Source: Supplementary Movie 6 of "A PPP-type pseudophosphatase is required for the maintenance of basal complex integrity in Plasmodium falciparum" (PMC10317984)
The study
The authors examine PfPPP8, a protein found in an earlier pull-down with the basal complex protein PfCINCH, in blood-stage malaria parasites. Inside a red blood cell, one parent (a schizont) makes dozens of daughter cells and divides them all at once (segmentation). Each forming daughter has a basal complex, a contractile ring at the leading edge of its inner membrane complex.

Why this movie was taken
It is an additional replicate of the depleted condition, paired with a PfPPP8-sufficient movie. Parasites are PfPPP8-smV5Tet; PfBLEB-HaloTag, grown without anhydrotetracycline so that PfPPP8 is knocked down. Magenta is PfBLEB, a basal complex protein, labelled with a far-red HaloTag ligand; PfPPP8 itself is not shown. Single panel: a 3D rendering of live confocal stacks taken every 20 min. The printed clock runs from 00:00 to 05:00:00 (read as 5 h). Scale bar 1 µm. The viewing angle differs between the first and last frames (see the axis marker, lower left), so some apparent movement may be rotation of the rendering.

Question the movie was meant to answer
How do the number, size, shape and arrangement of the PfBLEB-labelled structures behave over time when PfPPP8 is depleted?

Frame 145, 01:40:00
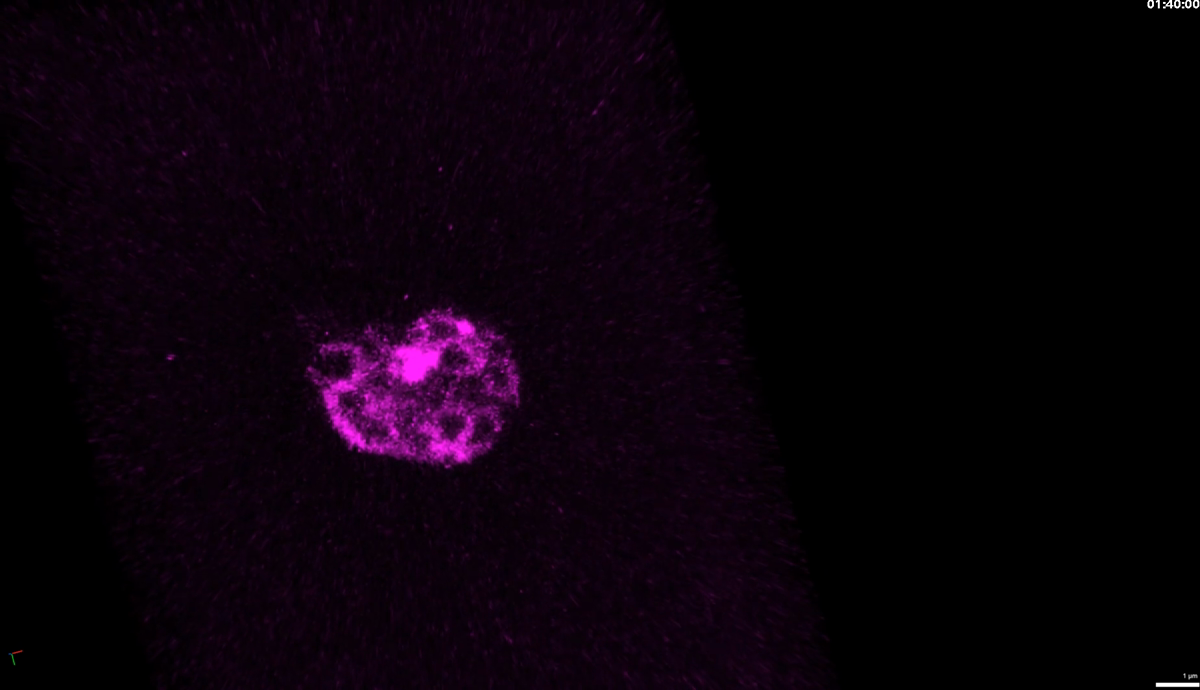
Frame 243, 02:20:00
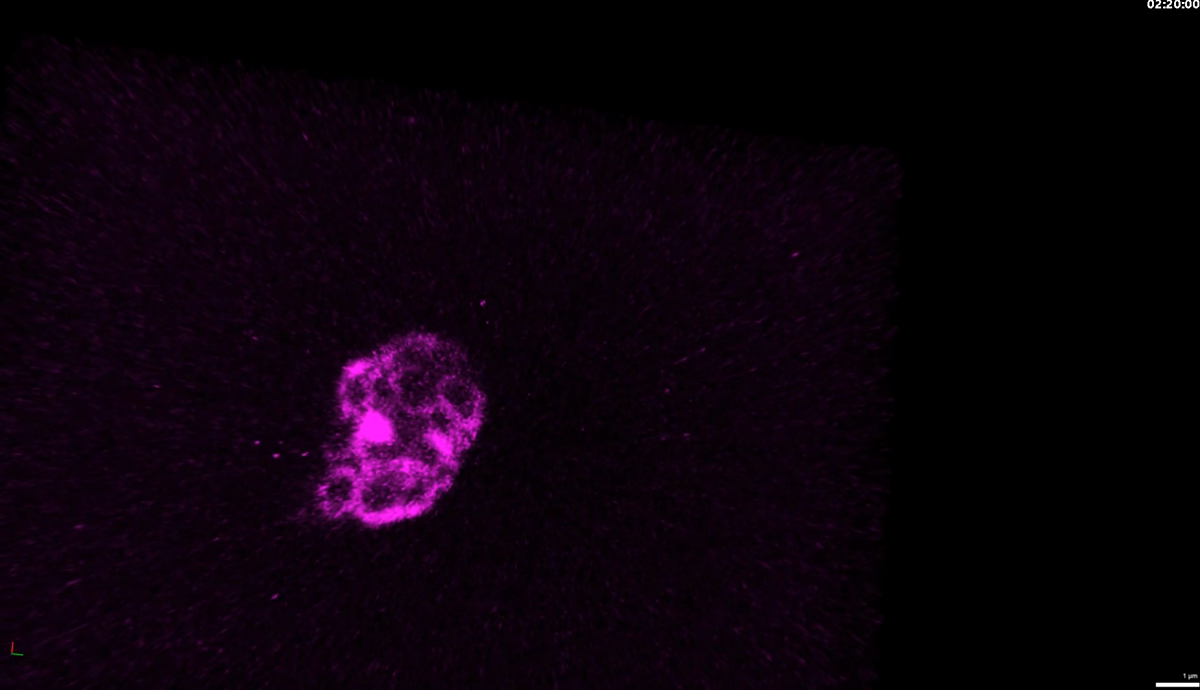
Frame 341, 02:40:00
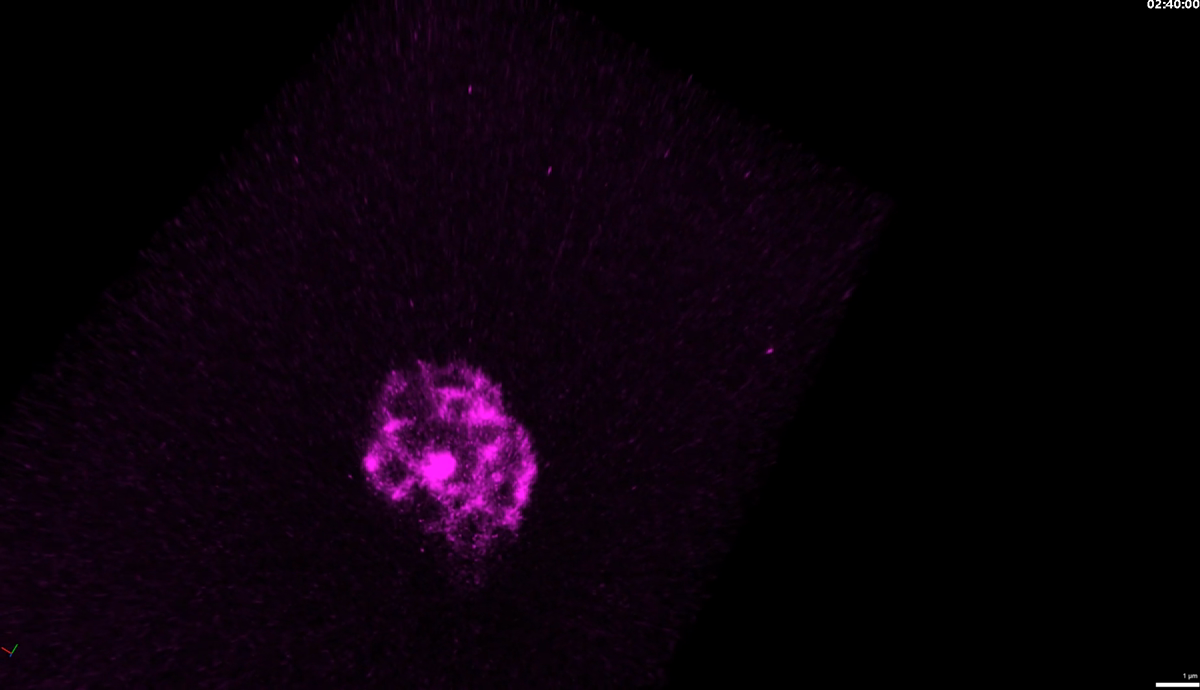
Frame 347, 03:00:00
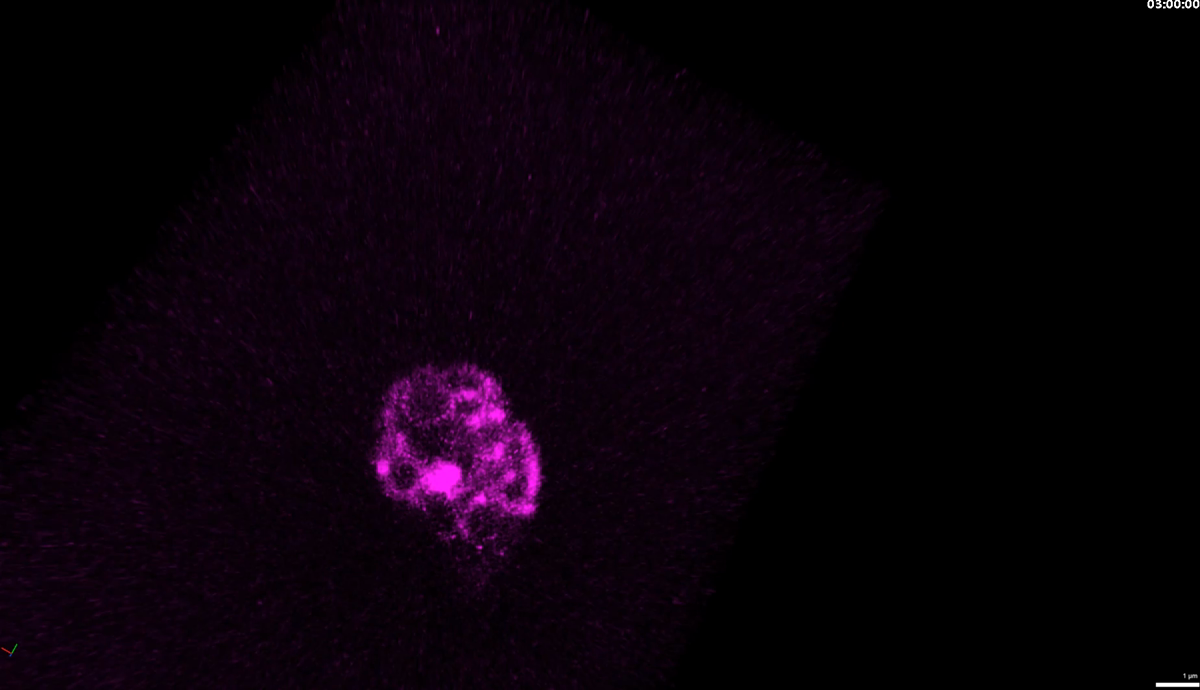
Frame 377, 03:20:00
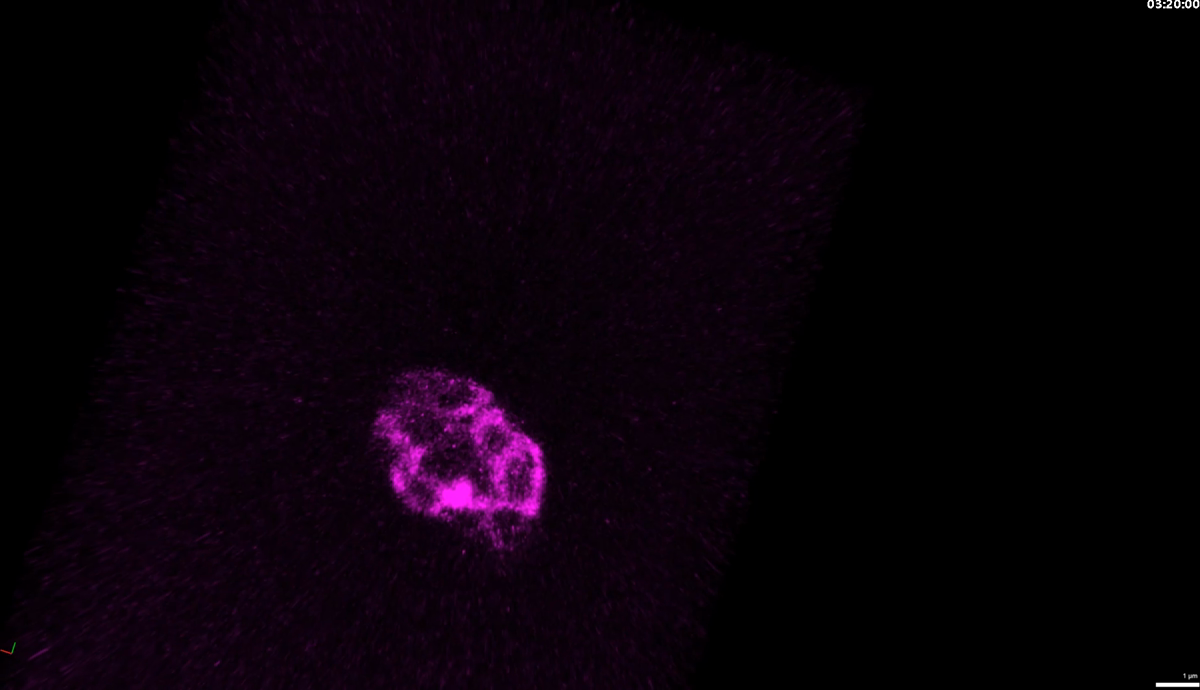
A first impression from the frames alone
Two similar PfBLEB outlines give way to one oval nearly 2 µm long. Seen: at 01:20 two small gaps sit side by side with a strong PfBLEB wall between them. The wall is weaker at 01:40, and by 02:20 one continuous oval occupies the place. The oval keeps its form through much of the turn at 02:20. Known: rings normally reach about 1 µm and each belongs to one daughter. Inference: two basal complexes may have joined by losing a shared wall, rather than one ring over-expanding. If so, PfPPP8 may be needed to keep neighbouring rings separate, and the lesion would arise during expansion, before contraction. The joining falls between 20 min steps, so it is not directly seen.

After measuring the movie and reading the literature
Two malaria ring outlines resemble one oval
In one malaria parasite lacking PfPPP8, two neighbouring ring outlines are followed by what looks like one oval nearly 2 µm long, but the wall between them had weakened and returned before, and label shows inside the oval when the image is turned, so joining of two rings is not shown.

What the claim needs and lacks comes first. Joining of two rings needs a reslice in depth, faster imaging and a membrane marker; none can be done from this rendering. A link to PfPPP8 needs more joining-like events in deficient than in sufficient cells. My one automated count did not show that: 19/172 and 7/60 wall losses in deficient cells, 11/86 and 27/202 in sufficient ones. It also missed the two events of interest, so it cannot settle the matter.

What is seen is one pair of outlines in one parasite. At 1:20 two gaps lie 0.7 µm apart with a wall about three times brighter than the gaps. At 2:20, in the first view, one oval 1.6-1.8 µm long occupies the place. The camera did not turn between the last 2:00 frame and the first 2:20 frame.

Three measurements go against joining. Across that unrotated step the wall fell only from 138 to 103, while one outer wall fell from 196 to 157; the low value of 87 came after the same stack had been turned. At 1:40 the wall had already been lower, at 96, and it returned to 129-138 at 2:00. When the 2:20 stack turns, a PfBLEB island (150-195 grey) moves out from the rim into the oval, from 0.31 to 0.77 µm from the rim knot, and the lowest crossing there is 111-122. This partly meets the first reader's own refutation. My gap positions were hand-seeded, so identity between views is uncertain.

One other deficient parasite, Movie 4, has one similar event: two gaps with a clear wall, then one larger outline. The new rim lies on the old shared wall, so one ring enlarging or sliding fits equally well. In sampled frames of two sufficient parasites I noticed no lasting oversized oval.

The paper already plots ring diameter for this deficient cell, with a maximum near 2 µm at 2:20, and explains oversized rings by over-stretch followed by breaks. It reports inner membrane complex around several nuclei. The PfCINCH study found larger rings enclosing multiple nuclei. I found no passage on two rings becoming one; that idea is all that remains new.

My reading is one distorted or broken ring in a crowded projection (0.45), two rings still separate in depth (0.30), joining (0.20) or an intensity effect (0.05). Intensities, lengths and the island's shift are seen; depth, ring identity and cause are untested.

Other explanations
Shares are exclusive and, with the 0.45 above, sum to 1.
1. Both rings still separate, overlapping or stacked in depth: 0.30. For: the island and septum appear on turning. Against: the camera did not move across 2:00 to 2:20, although the cell itself could have turned.
2. Two rings joined by losing a shared wall: 0.20. For: one oval over both territories; one similar Movie 4 event. Against: the wall was weaker at 1:40 and came back; the fall across the unrotated step is modest; label remains inside the oval; Movie 4 is ambiguous; wall loss is equally common in sufficient cells by a failed metric.
3. Display or intensity change: 0.05. For: one outer wall fell from 196 to 157 at the same step. Against: the other stayed at 202-205.

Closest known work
Nearest: PMC10317984 (source, opened): same cell; measures oversized, nonuniform rings and reports breaks, explained by over-stretch. Left as new: only the unproven idea that some oversized rings form by two neighbours joining. PMC6522492 (PfCINCH, opened in passages): residual PfCINCH forms relatively larger rings enclosing multiple nuclei and daughters are conjoined; different protein; no two-to-one transition in the passages read. PMC11175456 (opened in passages): enlarged basal complexes and high diameter variance in PfCen2-deficient schizonts; no joining in the passages read. PMC9360017 and PMC8653832 were seen in search only, not opened.

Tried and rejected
Gap and basin-size census over four movies: basins of several µm also in controls, because cell-interior spaces were counted; not used. Same-view wall-loss census: 11-13% per neighbouring pair per step in all four movies; it failed its positive control, Movie 3 steps were guessed from image changes, and 33 px/µm was assumed for Movie 5; it did flag this pair's 1:40 dip. Movie 4 hole-size measure leaked into background; only radial distances kept. The first saddle at frame 151 in Movie 4 used poorly placed gaps (separation 1.7 µm) and is ignored. No true 3D reconstruction and no systematic control count by eye. Movie 4's printed clock advances 25 min at the step used, whereas the paper states 20 min.

